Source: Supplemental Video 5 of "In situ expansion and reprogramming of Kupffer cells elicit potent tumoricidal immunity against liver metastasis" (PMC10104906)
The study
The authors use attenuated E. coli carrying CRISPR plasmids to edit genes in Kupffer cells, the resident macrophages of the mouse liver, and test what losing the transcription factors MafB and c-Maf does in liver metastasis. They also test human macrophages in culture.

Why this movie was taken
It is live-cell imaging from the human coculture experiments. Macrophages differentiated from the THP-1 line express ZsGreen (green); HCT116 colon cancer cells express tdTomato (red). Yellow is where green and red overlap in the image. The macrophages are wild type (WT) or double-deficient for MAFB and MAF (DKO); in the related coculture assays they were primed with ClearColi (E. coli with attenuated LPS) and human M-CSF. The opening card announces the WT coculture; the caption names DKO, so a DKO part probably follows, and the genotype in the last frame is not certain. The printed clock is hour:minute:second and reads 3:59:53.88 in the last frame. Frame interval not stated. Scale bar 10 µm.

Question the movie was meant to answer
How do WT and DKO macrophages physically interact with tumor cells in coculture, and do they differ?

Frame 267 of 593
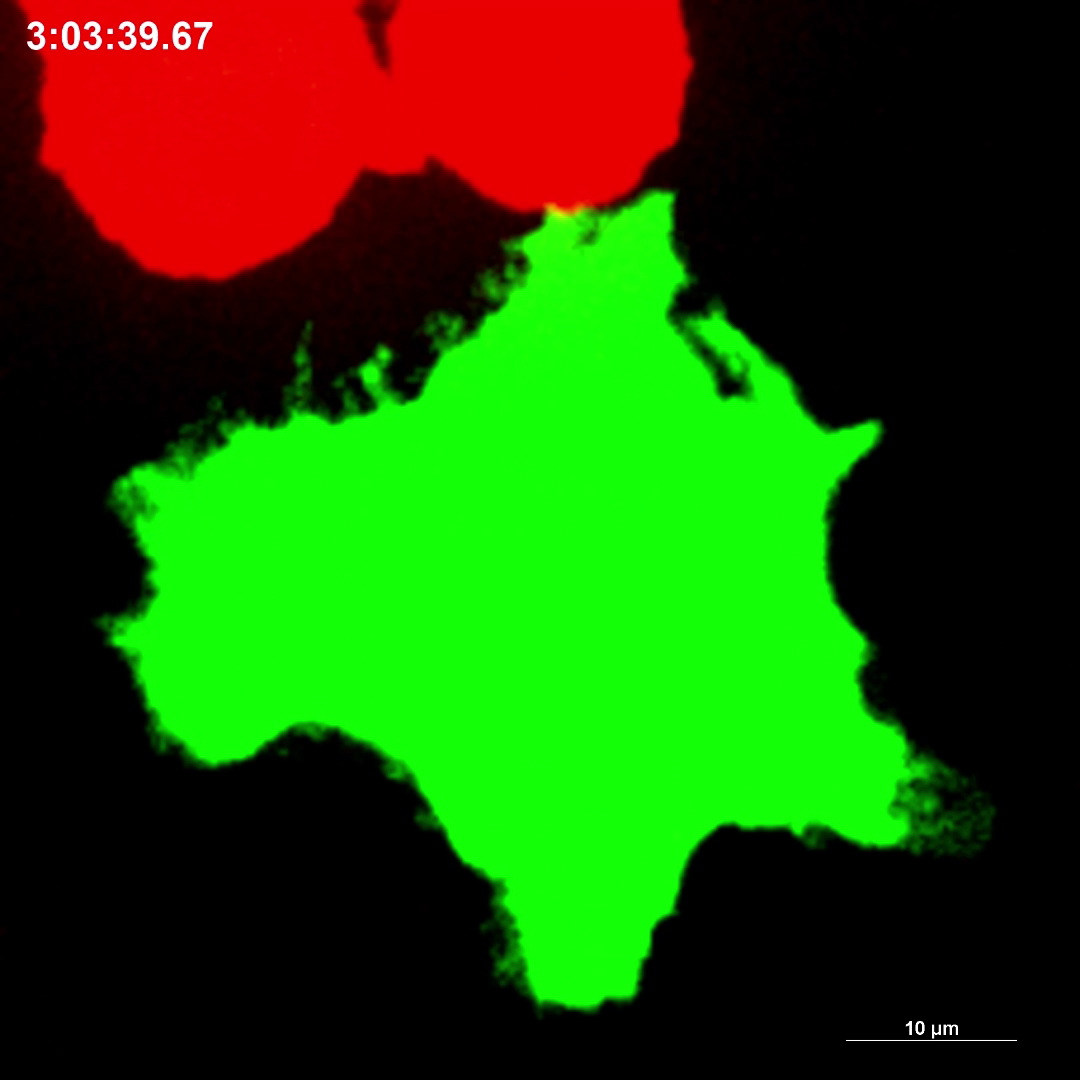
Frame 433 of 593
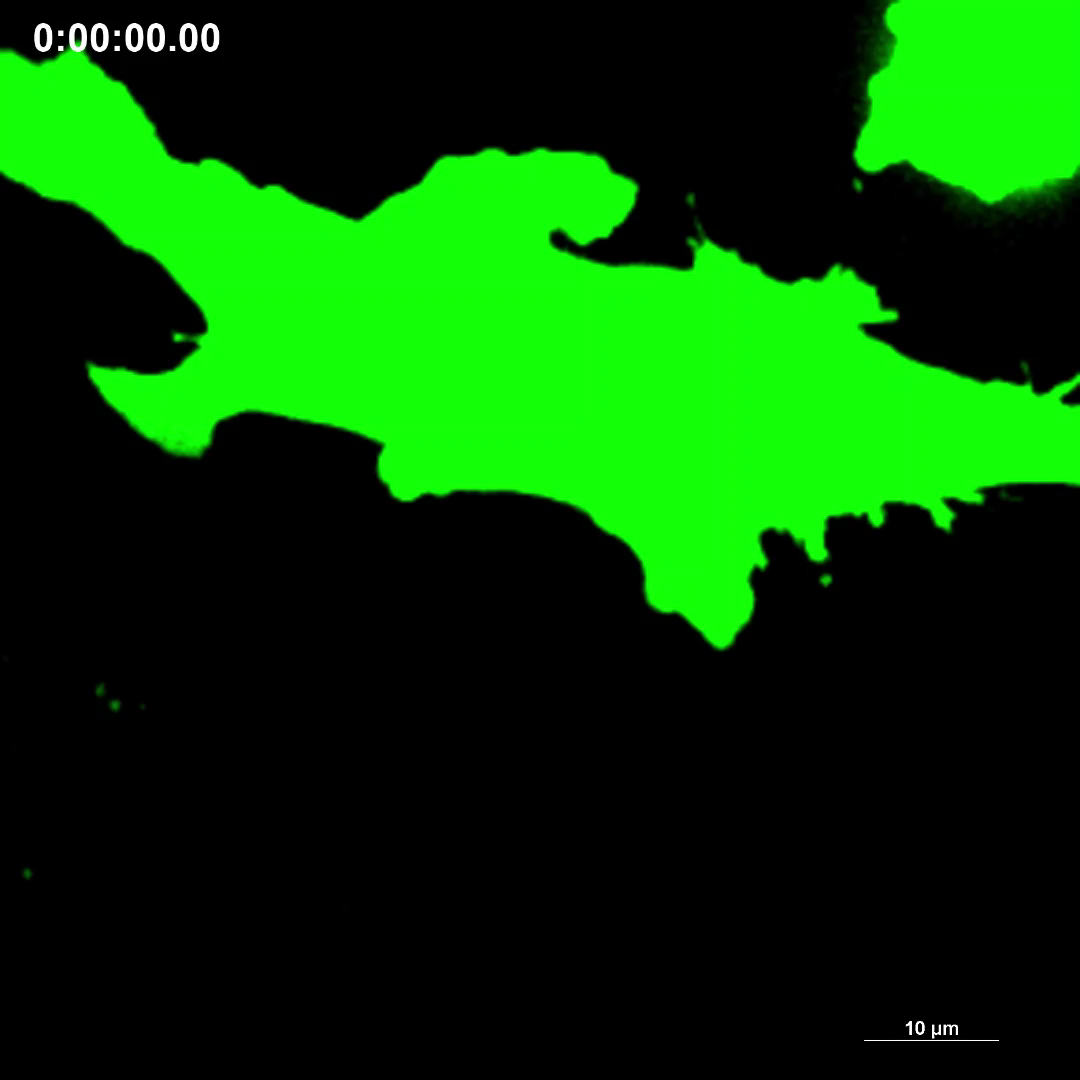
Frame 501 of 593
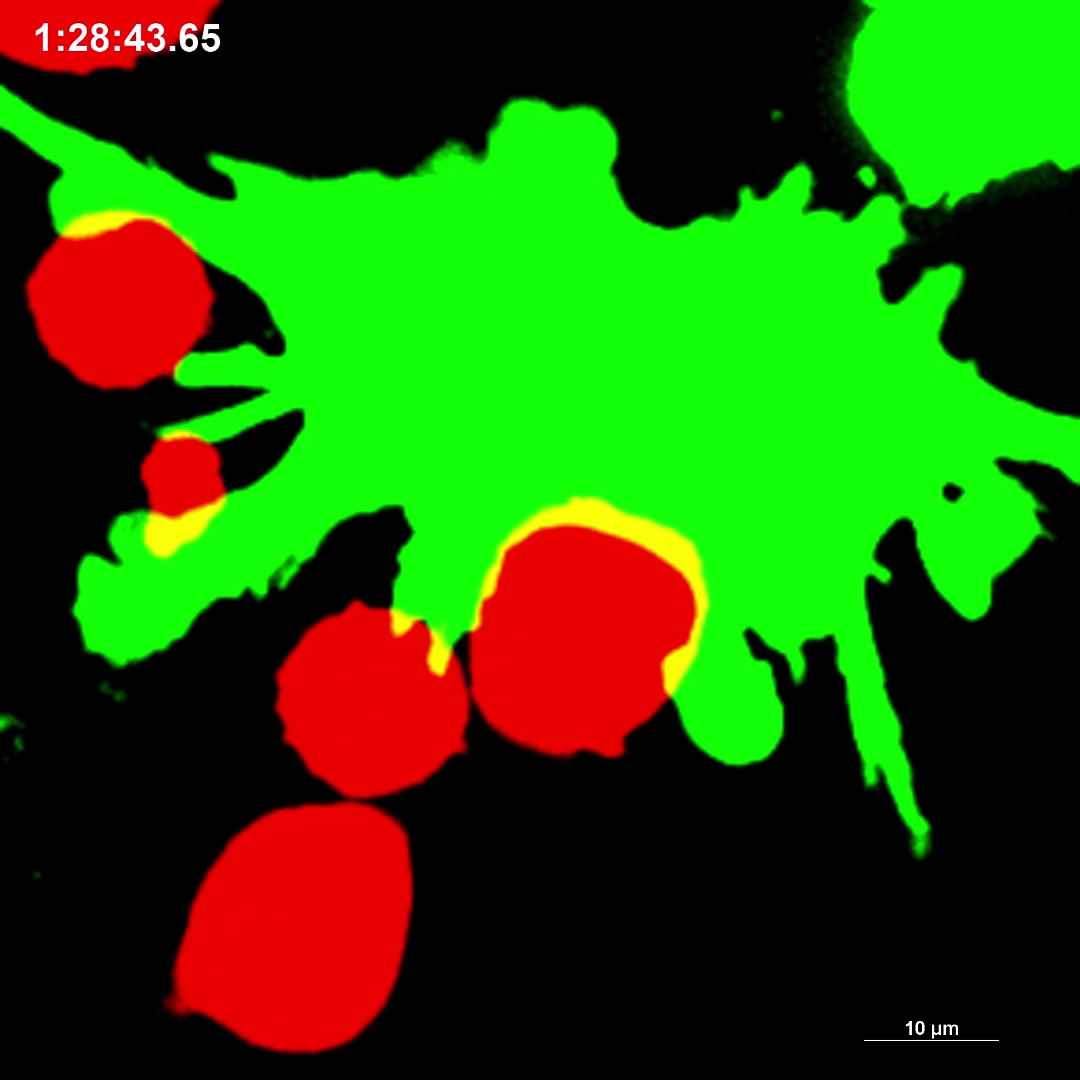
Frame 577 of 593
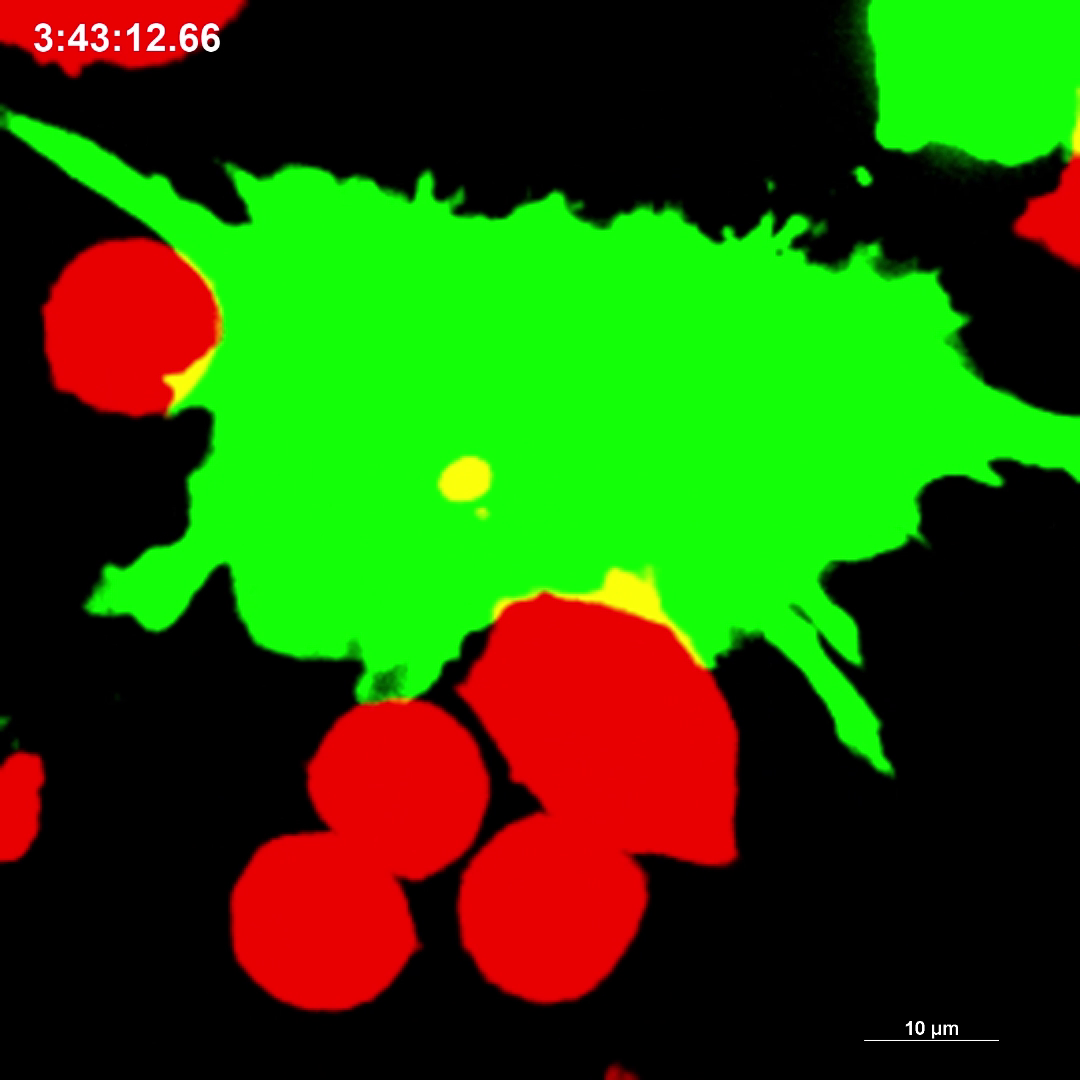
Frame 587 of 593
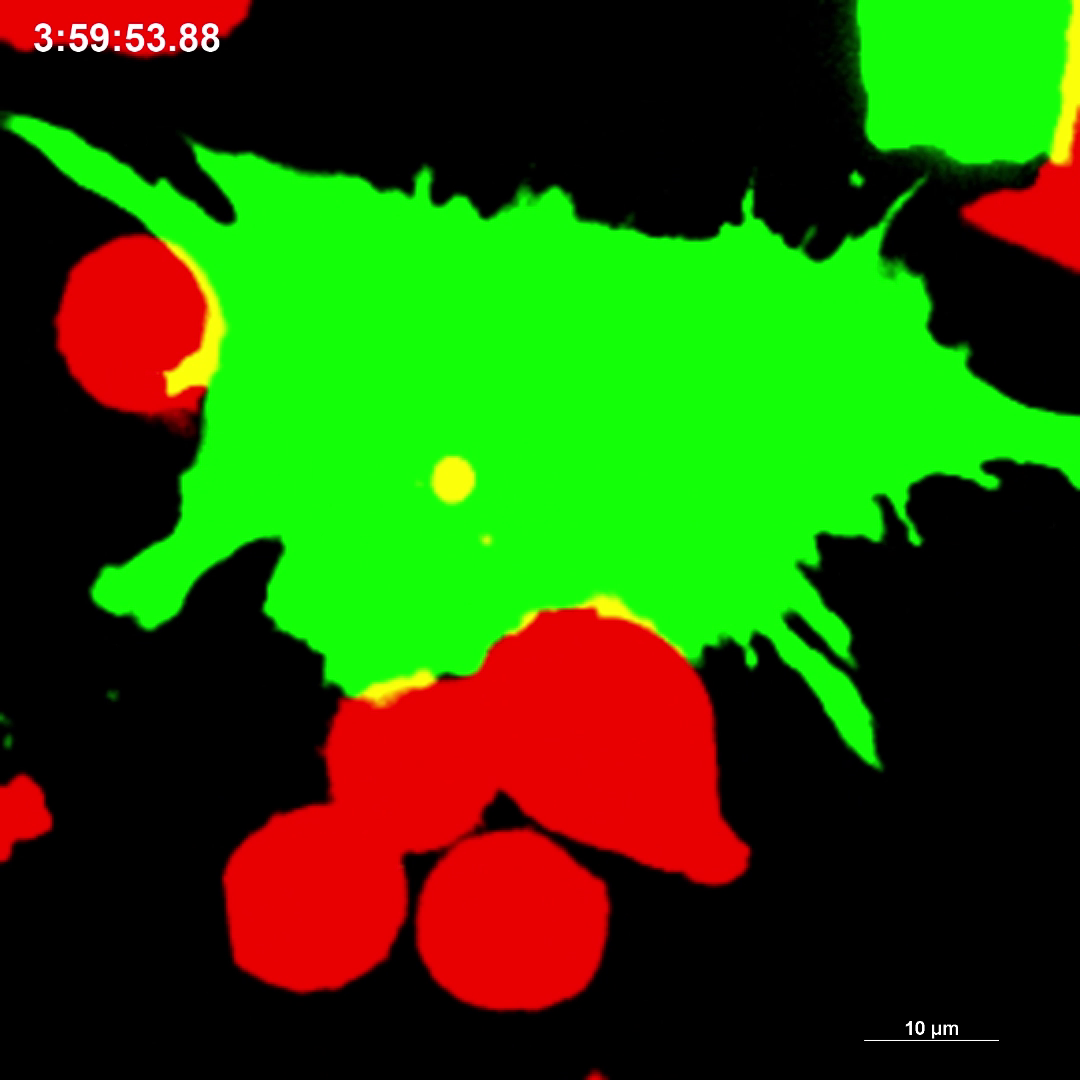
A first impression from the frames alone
A 3 to 4 µm tumor-derived body is rimmed by the macrophage, joined to the tumor cell by a neck, then kept while that cell survives. Seen: at 1:54 a tdTomato body lies at the macrophage edge, with marker overlap around much of it and a tdTomato-only core or strip on the side near the margin. At 2:20 a similar body is joined to the tumor cell by a neck. By 2:53 it is separate and inside the ZsGreen outline, where it stays to 3:59. The cell next to it spreads rather than collapsing. Known: trogocytosis takes pieces from living cells, usually much smaller ones. Inference: the partial rim at 1:54 may be a small cup that closed, making this a large bite or uptake of a pinched bleb. Against a simple bite, the body was already apart from the cell in this plane before the neck appeared, so docking of loose debris remains possible.

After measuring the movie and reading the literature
Macrophage takes a piece of a tumor cell
In one event, a ball of tumor material 3 to 4 micrometers wide, first seen just apart from a tumor cell, is next seen joined to it by a narrowing neck, then free and lying within the macrophage outline for an hour while the tumor cell keeps its shape; the paper already shows this as nibbling.

Nothing in this movie can show that the tumor material went inside: there is no depth series, and both colors are clipped. One exposure also speaks against a simple bite. With that said, the event is real, and it is one event: one DKO macrophage, one of three in-frame tumor cells that overlapped it.

The movie holds 18 distinct DKO exposures, 12 to 17 min apart. At 1:41 no separate body is present. At 1:53 one 3.5 µm wide sits at the macrophage edge with ZsGreen on about 85% of its rim. It is apart from the tumor cell at every threshold tried, by about 1 µm. In the next three exposures a similar body is joined to that cell by a link of 2.8, 2.4 and 0.85 µm; the narrowing holds at thresholds 40 to 160, but the last link is weak and vanishes at 200. From 2:53 the body is separate and within the macrophage outline in five of five exposures, at 9 to 11 µm². It seems to go deeper only because the macrophage edge advances past it. The donor spreads from 233 to above 300 µm² and does not break up.

A bite, or a bleb pinched from this cell, fits best, at about 60%. The narrowing link favors it. Against it stand the apart-first exposure and a 3.6 µm shift between the 1:53 body and the 2:06 knob, about one body width, so they may be two objects. Free bodies of like size drift in the WT field, so debris remains a fair rival. Force, scission, donor viability and genotype are untested.

Two other contacted tumor cells lost nothing visible, one through 13 exposures of overlap. WT shows no uptake, but true overlap in only 3 of 13 exposures, so it is no control. Neither of two other movies repeats the event, though Movie 4 has a fragment that bridges to the tumor and parts again.

The paper has this already. Figure 8J boxes this very body, joined, separating and free, and the text calls it grabbing fragments, like trogocytosis. Counts, 3D and pHrodo panels support uptake elsewhere. Figure 8J omits the apart-first exposure. Typical trogocytic bites average 1 µm, and Kupffer cells can rip off large pieces. A size, a neck and one awkward frame remain. Score low.

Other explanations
1) Loose debris docks at the edge, then looks joined and is taken up: about 22%. For: apart first; free bodies of 3.5 and 4.4 µm² appear in the WT field; a 43 µm² body passes in DKO at 1:28. Against: 3 consecutive joined exposures with a narrowing link. A 37 µm² body lies far off at 1:41, so the 1:28 body probably moved away (inference). Clipping could fake contact across a small gap.
2) Overlap in depth, body above or below the macrophage: about 12%. For: broad yellow at contacts; no z data; clipped ZsGreen would hide a phagosome hole. Against: ZsGreen follows 85% of the rim at 1:53, and the body stays nearly fixed as the margin passes it.
3) Apoptotic bleb from a dying donor: about 6%. Against: donor outline kept to 3:43. The authors leave this open in vivo.
4) Display or repeated-frame artefact of the body itself: rejected; present in all 9 distinct exposures from 1:53 to 3:59.

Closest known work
Nearest: PMC10104906 (source; passages and figures opened): the same event in Fig 8J. Left as new: a size, the link widths, and the omitted apart-first exposure, from 1 event.
PMC12716991 (opened, passages): macrophage trogocytosis of opsonized cells, bites averaging about 1 µm. Same act; here the body is 3-4 times wider, with no antibody mentioned in the coculture methods read.
PMC5585239 (opened, passages): Kupffer cells rip large fragments off crawling iNKT cells given antibody. Same large-piece removal; differs in antibody, crawling and lethal outcome.
PMC9307775 (opened, passages): human macrophages trogocytose renal cancer cells in live imaging; trigger is CD47 blockade.
PMC13079925 (opened, passages): sublethal versus larger lethal bites in fly border cells.
PMC9536838 (opened, passages): lobes of living germ cells cannibalized by endoderm in C. elegans.
PMC13193709 (abstract in search only): ingestion of live melanoma cells by skin macrophages.

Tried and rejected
Corrected from my first report: I said four thresholds confirmed the whole sequence, but those covered only body area when separate; the link has now been tested at six thresholds. The estimate for a bite was lowered. First path-based neck measurement had misplaced seeds at 2:06, 2:20 and 2:36 and was discarded. Interior-body detector also picked up scale-bar text (0.2-0.7 µm²), not counted. WT as control: rejected, true overlap in 3 of 13 exposures, at most 1.1 µm². Inward transport: rejected. Drift: too small. 1:28 body as source: unlikely, not excluded. A small yellow ring around a green center at 3:26 near the same cell was not explained. A check failed on import.

